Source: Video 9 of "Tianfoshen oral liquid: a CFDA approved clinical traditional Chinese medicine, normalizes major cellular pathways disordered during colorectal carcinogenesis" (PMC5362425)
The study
The authors test Tianfoshen oral liquid (TFS), a Chinese medicine made from eight herbs, on human colorectal cancer cell lines, on the colon epithelial line NCM460, and on tumours grown in mice.

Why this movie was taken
It belongs to a set of paired films of cultures with and without TFS; Video 9 would be the untreated member of the SW480 pair. Cells in a 96-well plate were imaged in an IncuCyte ZOOM live-cell system by phase contrast, with no fluorescent marker. Single panel; scans 1 h apart for 48 h, with the clock printed in the frame (day 0, 0:00 to day 2, 0:00). Field 2.40 x 1.80 mm; scale bar 500 µm.

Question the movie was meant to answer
How do the number, shape and coverage of the cells in this culture change, if at all, over 48 h?

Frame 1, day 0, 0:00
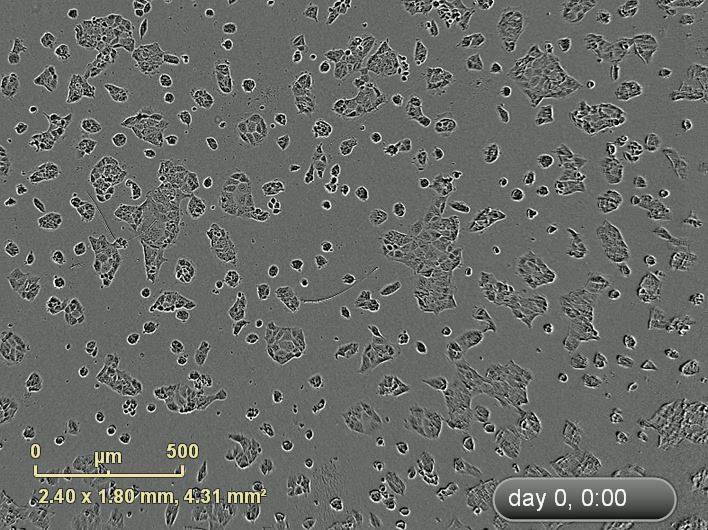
These are human colon epithelial cells growing as an adherent culture, probably the DLD-1 carcinoma line without TFS. The frame does not name the line, but the paper's other films help: the flat, angular islands here match those in the film that fits DLD-1 with TFS, and differ from the small rounded cells in the two films that fit SW480 and the tightly packed clumps in the one that fits treated NCM460. Such cells grip the plastic through integrins and hold their neighbours through junctions, so a dividing cell's daughters tend to stay together and build an island. DLD-1 is known to carry KRAS G13D (PMC3508995), which keeps growth signalling active. The film asks whether the population expands, holds or dies over 48 h; if it is the untreated control, it sets the baseline against which TFS is judged.

At the start the culture is sparse and well attached, with cells covering about a third of the surface. Many cells already sit in islands, from a few cells to several dozen, where flattened polygonal cells meet along shared borders and some edge cells extend pointed protrusions onto free plastic. Between them lie many single cells and pairs, often compact with a bright phase rim. These could be poorly spread, in mitosis or dying, which one frame cannot separate. Ample open plastic remains, so space should not yet limit growth.

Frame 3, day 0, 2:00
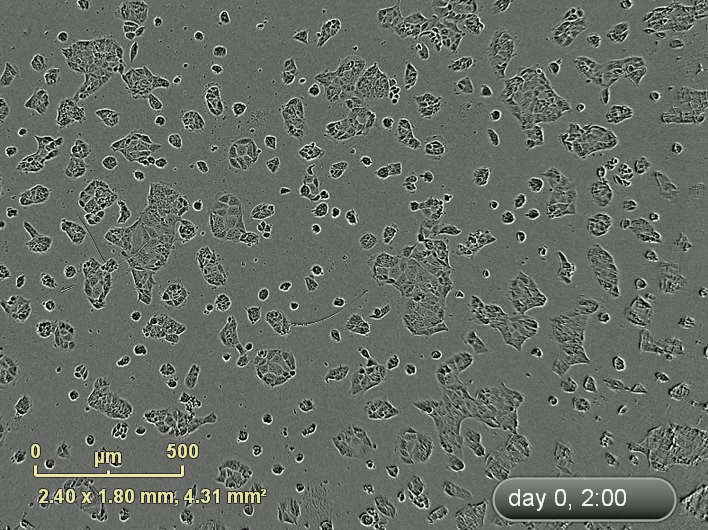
The cells are rearranging more than multiplying: edges advance and retract, and neighbours that touch stay together, so islands grow partly by joining. The whole pattern shifts together because the scan position moved; migration has to be judged between neighbours. By that measure, two mid-sized islands whose corners were only a narrow gap apart at the start now meet at a narrow bridge, and two small clusters beside them come into contact. A small cell trailing an elongated island has become part of its tip, and a spindle-shaped cell has merged with a nearby cluster.

Underneath, Rac-driven actin protrusions probably push edge cells across free plastic, and cadherin contacts then hold those that meet, although no marker shows either. Some islands also change outline, one from angular to more rounded, which suggests contractile tension along the edge.

Coverage is about the same and most compact single cells remain compact. A two-hour interval is short against a cell cycle of roughly a day, so this says little yet about proliferation; there is no widespread detachment either.

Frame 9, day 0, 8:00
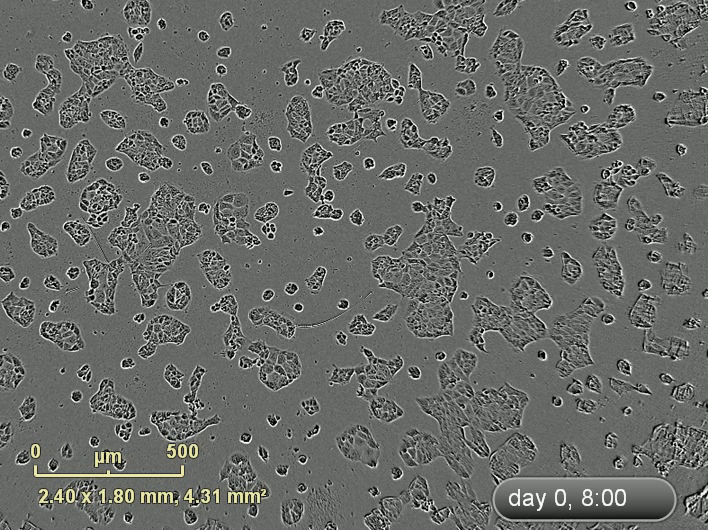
The culture is consolidating and growing at once. A cluster of a few cells and its neighbour become one elongated island within the first two or three hours. Elsewhere a compact cell beside a narrow island ends up joined to it by a tapered bridge, and several other pairs of clusters once separated by gaps of tens of micrometres are now continuous. These links persist once formed, which fits adhesive junctions holding cells that protrusions bring into contact.

After joining, some groups round up. One angular island now has a smoother oval outline, probably because actomyosin tension shortens its free edge while cells inside rearrange.

The fewer separate objects reflect merging, not cell loss, because covered area climbs from about 37% to 45% of the surface in these six hours. Spreading supplies part of that, but growth probably does too: a small round island at centre right that touches no neighbour enlarges from about 3,000 to 4,400 µm², so it cannot have gained area by merging. Individual divisions are not reliably resolved by hourly scans at this magnification. Many compact single cells remain attached, and there is no widespread detachment.

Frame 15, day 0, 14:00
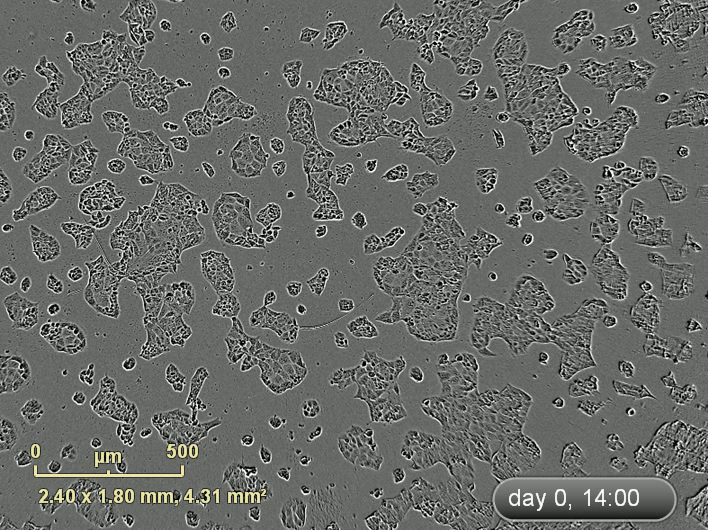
The islands are now joining each other into branching sheets, beyond simply gathering up stragglers. Below the large island left of centre, a lower lobe, an oval island and a round cluster were separate at 8:00; they make contact over roughly 10:00 to 12:00 and form one continuous lobe by 14:00. Chains of clusters near the centre also fuse, and two islands at upper right become one. Protruding edge cells probably make the first contacts, then adhesion and tension broaden them. Links widen at different rates: a small cluster at upper left reaches the neighbouring oval island by a thread about 10 µm wide at 10:00, and by 14:00 this is a neck a few cells wide but still narrower than either body.

Coverage rises from about 45% to 52%, as islands spread and gaps close. Growth contributes: the untouched round island at centre right keeps enlarging and now shows about a dozen cells, more than at 8:00, although individual divisions cannot be followed. Many compact cells stay isolated yet attached, so there is no sign of widespread death, and open plastic still leaves room to expand.

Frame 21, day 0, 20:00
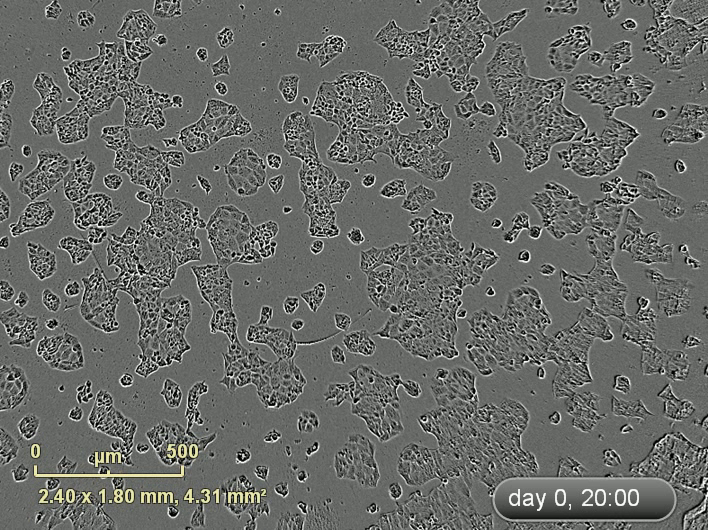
The islands keep linking into larger sheets, and one shows how its edge can switch from a rounded boundary to an advancing front. The narrow island below a round neighbour, left of centre, has a smooth upper end at 14:00. It becomes angular and broad over roughly 15:00 to 17:00, then reaches the neighbour's lower border by about 20:00. Edge cells there probably extended actin-driven protrusions and gripped the plastic as contractile tension along the edge was overcome; mechanical pull from cells behind could contribute.

The large island at left also gains a narrow link to the cluster above it, and the column nearer the centre absorbs a small side cluster. At right, several groups close their gaps to form a chain.

The small cluster's neck noted at 14:00 keeps widening, to a broad border within three or four hours, so a thread-like first contact here matures into full fusion. Coverage rises from about 52% to 57%, from both spreading and division: the round island at centre right, still touching no neighbour, reaches about 7,400 µm², over twice its starting area, and shows nearly 20 cells. Many compact cells and clusters remain isolated and attached, without widespread loss.

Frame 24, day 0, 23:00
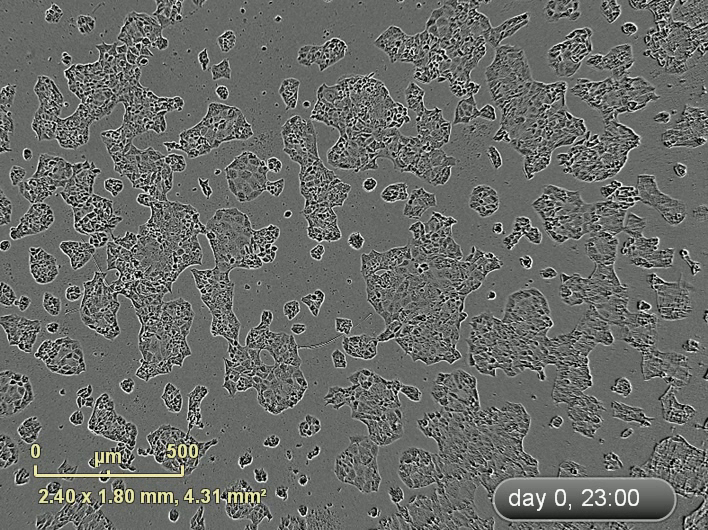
The sheets have begun to wrap around bare plastic and enclose it, because islands are now meeting at more than one point. Left of centre, a small cluster and the island below it were divided by an open cleft at 20:00; their borders come together around it by about 22:00, leaving a small, smooth oval hole of about 1,000 µm² inside one continuous group at 23:00. Beside the large left-hand island, a second contact with its elongated neighbour also traps a small round gap, from about 21:00, but its outer rim is only a thin bridge. In other epithelia such holes close by edge cells crawling inward or by an actomyosin ring tightening around the rim; both holes here remain open, so neither mechanism can be assigned.

A cluster near the centre also gains a narrow link to the largest central island, the large left-hand island touches its round neighbour above a long cleft, and gaps narrow or close among upper-left islands. Coverage rises by about three percentage points, much the hourly pace of the preceding interval, so growth and joining continue together. Many small clusters remain attached and isolated, with no widespread loss.

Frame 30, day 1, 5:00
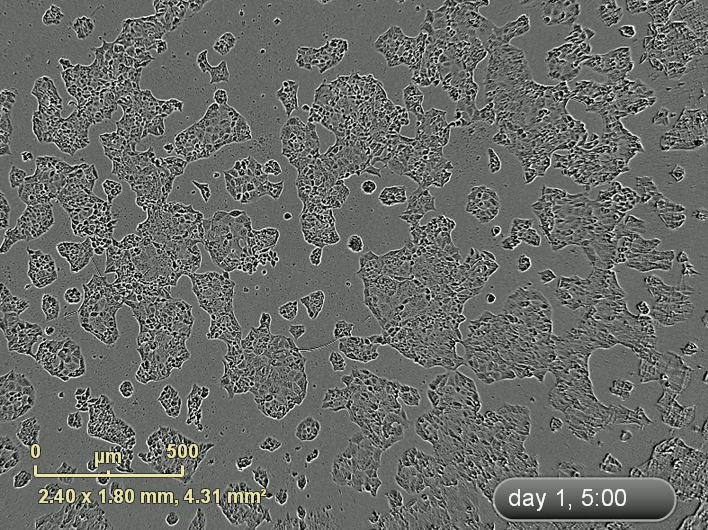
The gaps the sheets enclosed follow different fates: one closes steadily, one reopens, and a new one is trapped. The small oval hole inside the group left of centre stays smooth as it shrinks, is a remnant by 4:00 and is gone by 5:00, its rim moving in only a few micrometres an hour. In other epithelia a tightening actomyosin cable makes a gap rounder and smooth-edged, whereas crawling leaves a rough edge (PMC4510701); the outline here favours a cable without proving it. The small round gap beside the large left-hand island loses its thin outer bridge by 0:00 and opens to the bare plastic, then is closed off again by about 4:00 to 5:00, so early contacts can fail.

That island's narrow contact with its round neighbour broadens, but the cleft below it does not shut: around 2:00 to 3:00 the large island touches the narrow island beneath, and the cleft becomes a closed triangular pocket, still open at 5:00.

Larger bodies link too: the narrow column near the centre joins the upper central island, and the largest central island meets its right-hand neighbour around 2:00 to 4:00. Coverage rises from about 60% to 66%, and the isolated round island keeps enlarging, so proliferation contributes although single divisions are unresolved. Some small clusters stay attached and isolated, without widespread loss.

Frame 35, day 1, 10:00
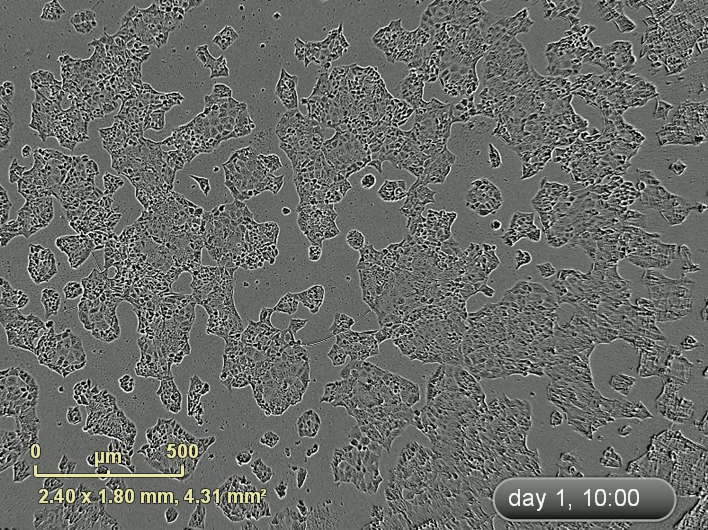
Closure of the sheets is now happening at many contacts at once, and it follows the same steps: touch, broaden, enclose, shrink. The triangular island at upper left, which met the neighbouring column at one corner by about 5:00, turns that point contact into a broad border by 9:00 to 10:00. Below, the lobe and the narrow island beside it meet across their cleft at about 8:00 to 9:00, trapping a rounded pocket of about 3,000 µm² that is only slightly smaller by 10:00. The triangular pocket just above shrinks to less than half its area at 5:00. Crawling edge cells or contractile rim tension could shrink it, and cell crowding from division may push too.

Near the centre, two small clusters fuse and then link to the lower island, and the largest central island connects with the sheet below it. Its contact with the right-hand neighbour, narrow earlier, is now a broad border, consistent with adhesion spreading along facing edges.

Coverage rises from about 66% to 72%. Growth is contributing: the round island at centre right, still touching nothing, now holds two dozen or more cells over roughly 11,000 µm², more than three times its starting area. Several small clusters stay isolated and attached, with no widespread loss, and open plastic remains.

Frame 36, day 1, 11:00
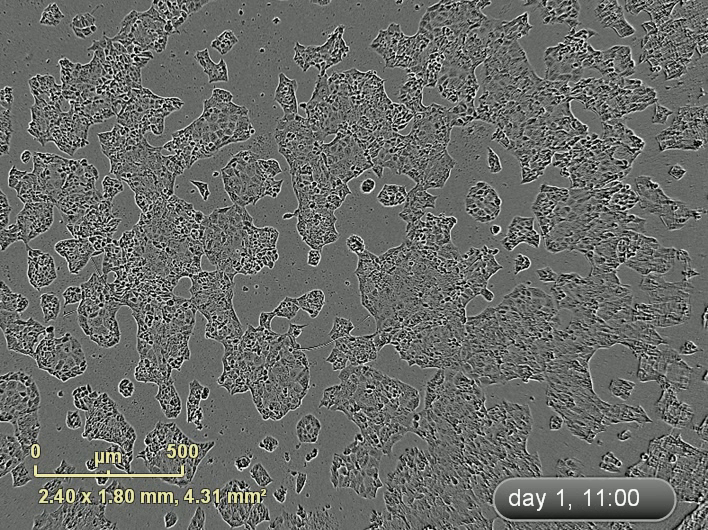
The sheets go on recruiting neighbours by touch, while the pockets they already enclose change only a little in this one hour. At left, an island sends out a pointed protrusion that reaches the upper corner of the oval island below it, which was still separate at 10:00. A compact cell beside the narrow column near the centre is now joined to its edge by a tapered link, and the island above the upper central sheet appears to touch down on it. Rac-driven actin protrusion probably makes these narrow first contacts, with adhesion broadening some of them later.

Inside the sheet left of centre, the triangular pocket and the larger rounded one both shrink somewhat, while the small round one barely changes; with single scans an hour apart, a real difference in their rates cannot be claimed. In the upper central sheet, the gap left between it and the column has narrowed to a slit. Rim cells may crawl, pull or be pushed by crowding.

Coverage hardly changes, too little in an hour to judge proliferation, and there is no widespread detachment.

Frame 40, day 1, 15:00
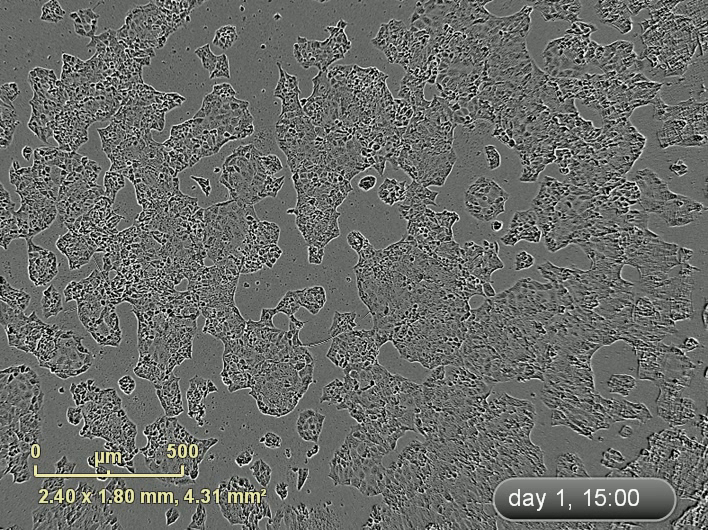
The sheets keep converting contacts into enclosures while the older pockets shrink. In the group left of centre, the triangular pocket changes little to about 14:00 and then collapses to a remnant of about 300 µm² by 15:00. The larger rounded pocket falls over the same interval from about 2,000 to about 500 µm², with its steepest loss after 13:00. The small round one also narrows. Most of the loss comes within an hour or two, so closure is not steady. Rim crawling, actomyosin tension and crowding all remain possible drivers.

New gaps are being trapped too. A small cluster on the edge of the left-hand island meets the column beside it at about 13:00 to 14:00, sealing a larger area of bare plastic, and a lobe of the largest central island reaches the sheet to its right, pinching off a notch. The tapered protrusion that reached the oval island at left has thickened into a neck, consistent with adhesion spreading from a first contact.

Coverage rises from about 73% to 78%. Division probably helps, but single divisions remain unresolved. Several isolated clusters stay attached, without widespread loss.

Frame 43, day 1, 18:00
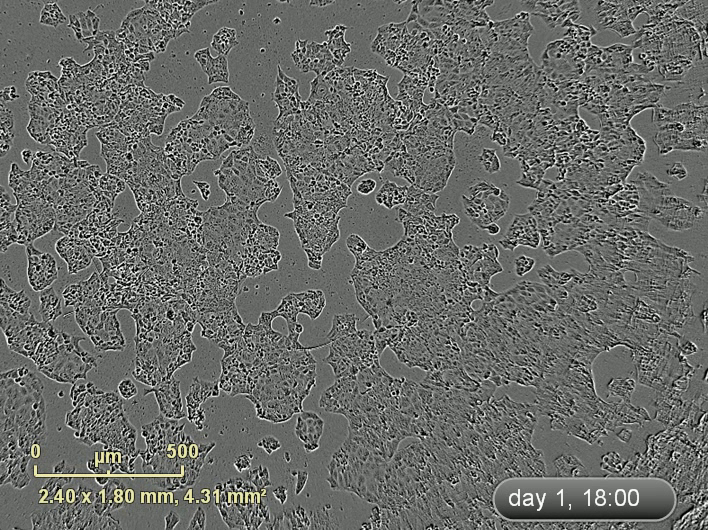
The sheets are finishing the small gaps while their open edges keep reaching outward. In the group left of centre, the rounded pocket and the last of the triangular one close by about 18:00, while the small round one persists as a remnant roughly 10 µm across. The smallest pocket is therefore the last to close, so size alone does not set the order; local crawling, rim tension or crowding must differ. A small pocket farther right in the large sheet also narrows, whereas the larger area trapped beside the left-hand column stays open.

At lower left, the smooth end of an elongated island develops pointed lobes from about 17:00, suggesting that Rac-driven protrusion locally overcame edge tension. A small cluster near it joins the large lobe at its right, and a compact cell attaches to the round isolated island at centre right, its first visible join to another cell.

Coverage rises from about 78% to 81%; division probably adds cells, and there is no widespread detachment.

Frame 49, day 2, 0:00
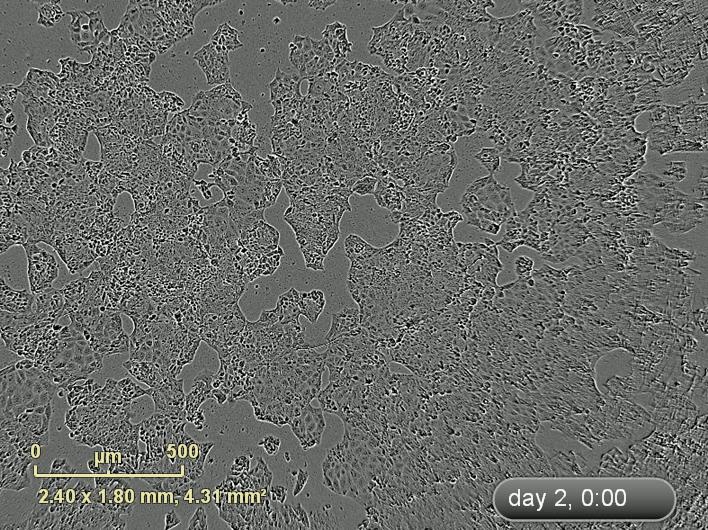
The culture ends as a nearly continuous sheet, with gaps now being closed from the rim and bridged by cells stranded inside them. The larger pocket beside the left-hand column changes from angular to a smaller, smooth oval. In other epithelia a contracting actomyosin cable rounds and smooths a gap (PMC4510701), so this favours rim tension, though crawling and crowding may still contribute. In a neighbouring gap, cells on one side reach the trapped spindle-shaped cluster by about 21:00 and those opposite by 23:00, so it becomes a bridge that divides the gap. Near the centre, the round isolated cluster elongates and by 0:00 links the column to the cells at its right. At lower left, facing lobes meet by about 21:00 and seal off a pocket that then narrows. The round island at centre right also touches its neighbour.

Over 48 h, coverage grows from about a third to nearly nine tenths, though poor contrast at right limits the estimate. Interiors stay about as densely packed, so spreading alone cannot readily explain this, and the round island that enlarged more than threefold before touching anything points the same way: division contributed substantially, though single divisions were not resolved. Widespread detachment never appears, which fits an expanding, untreated culture but cannot confirm its identity.

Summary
The culture works as an adherent epithelium that builds sheets from islands while its cells multiply. Edge cells reach across bare plastic, most contacts hold, and the joined groups broaden, enclose gaps and fill them. Actin protrusion, cadherin adhesion and actomyosin tension probably drive these steps, but no marker shows them.

At 0:00 cells cover about a third of the surface as singles, pairs and small islands. Through 14:00 islands gather stragglers and begin to fuse into branching groups, some rounding up after joining, and coverage passes half. From about 20:00 they meet at several points and trap bare pockets. One early hole takes about six hours to close, another loses its thin rim and reopens before being sealed again, and pockets trapped on day 1 close over roughly nine to fifteen hours. By day 1, 11:00 most large islands belong to connected sheets, and by day 2, 0:00 a nearly continuous layer surrounds the remaining gaps. Its interiors stay tightly packed, so growth supplied many cells while migration and adhesion organised them. Widespread detachment never appears.

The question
The movie answers most of this. Coverage rises steadily, from about a third at 0:00 to roughly half at 14:00, two thirds at day 1, 5:00 and nearly nine tenths at day 2, 0:00; poor contrast at right makes these estimates rough. Culture shape changes from scattered islands to connected sheets. Individual cell shape is less certain: many compact singles disappear into sheets, and flat polygonal cells persist in places. Cell number rises: cell-sized dark spots in the better-contrasted left and centre increase nearly threefold at little-changed density, a rough proxy, and one isolated island enlarges more than threefold, from about 3,000 to 11,000 µm², before touching any neighbour. Single divisions were not resolved. The cells resemble those in the film that fits DLD-1 with TFS and not those in the films that fit SW480, so this is probably the untreated DLD-1 control, though nothing in the frames confirms it. In that likely partner, coverage starts similar, peaks near one half around day 1 and then falls as islands break into ragged clumps. If the pairing is right, TFS stops this expansion; this film alone cannot show that.

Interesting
First, pockets closed unequally: on day 1 the smallest outlasted two larger neighbours, and an earlier hole and a late pocket were smooth ovals as they shrank. Their rims may contract like a purse string, though crawling or crowding could also act. I am sure of the unequal closure and unsure of the mechanism. Imaging F-actin and myosin at minute intervals, with myosin or Rac inhibition, would test it.

Second, some clusters stayed isolated for most of the film yet kept growing, including the round island at centre right, which touched no other cells until late on day 1. Division therefore does not require joining a sheet. The growth is clear; that it is one clone is a guess. Nuclear labels and single-cell tracking would give its division rate.

Third, patches of larger, flatter cells remain beside finely packed regions at day 2, 0:00. These could be distinct subclones or local differences in crowding. I am moderately sure of the pattern. Lineage barcoding, nuclear labels and replating sorted cells would test it.

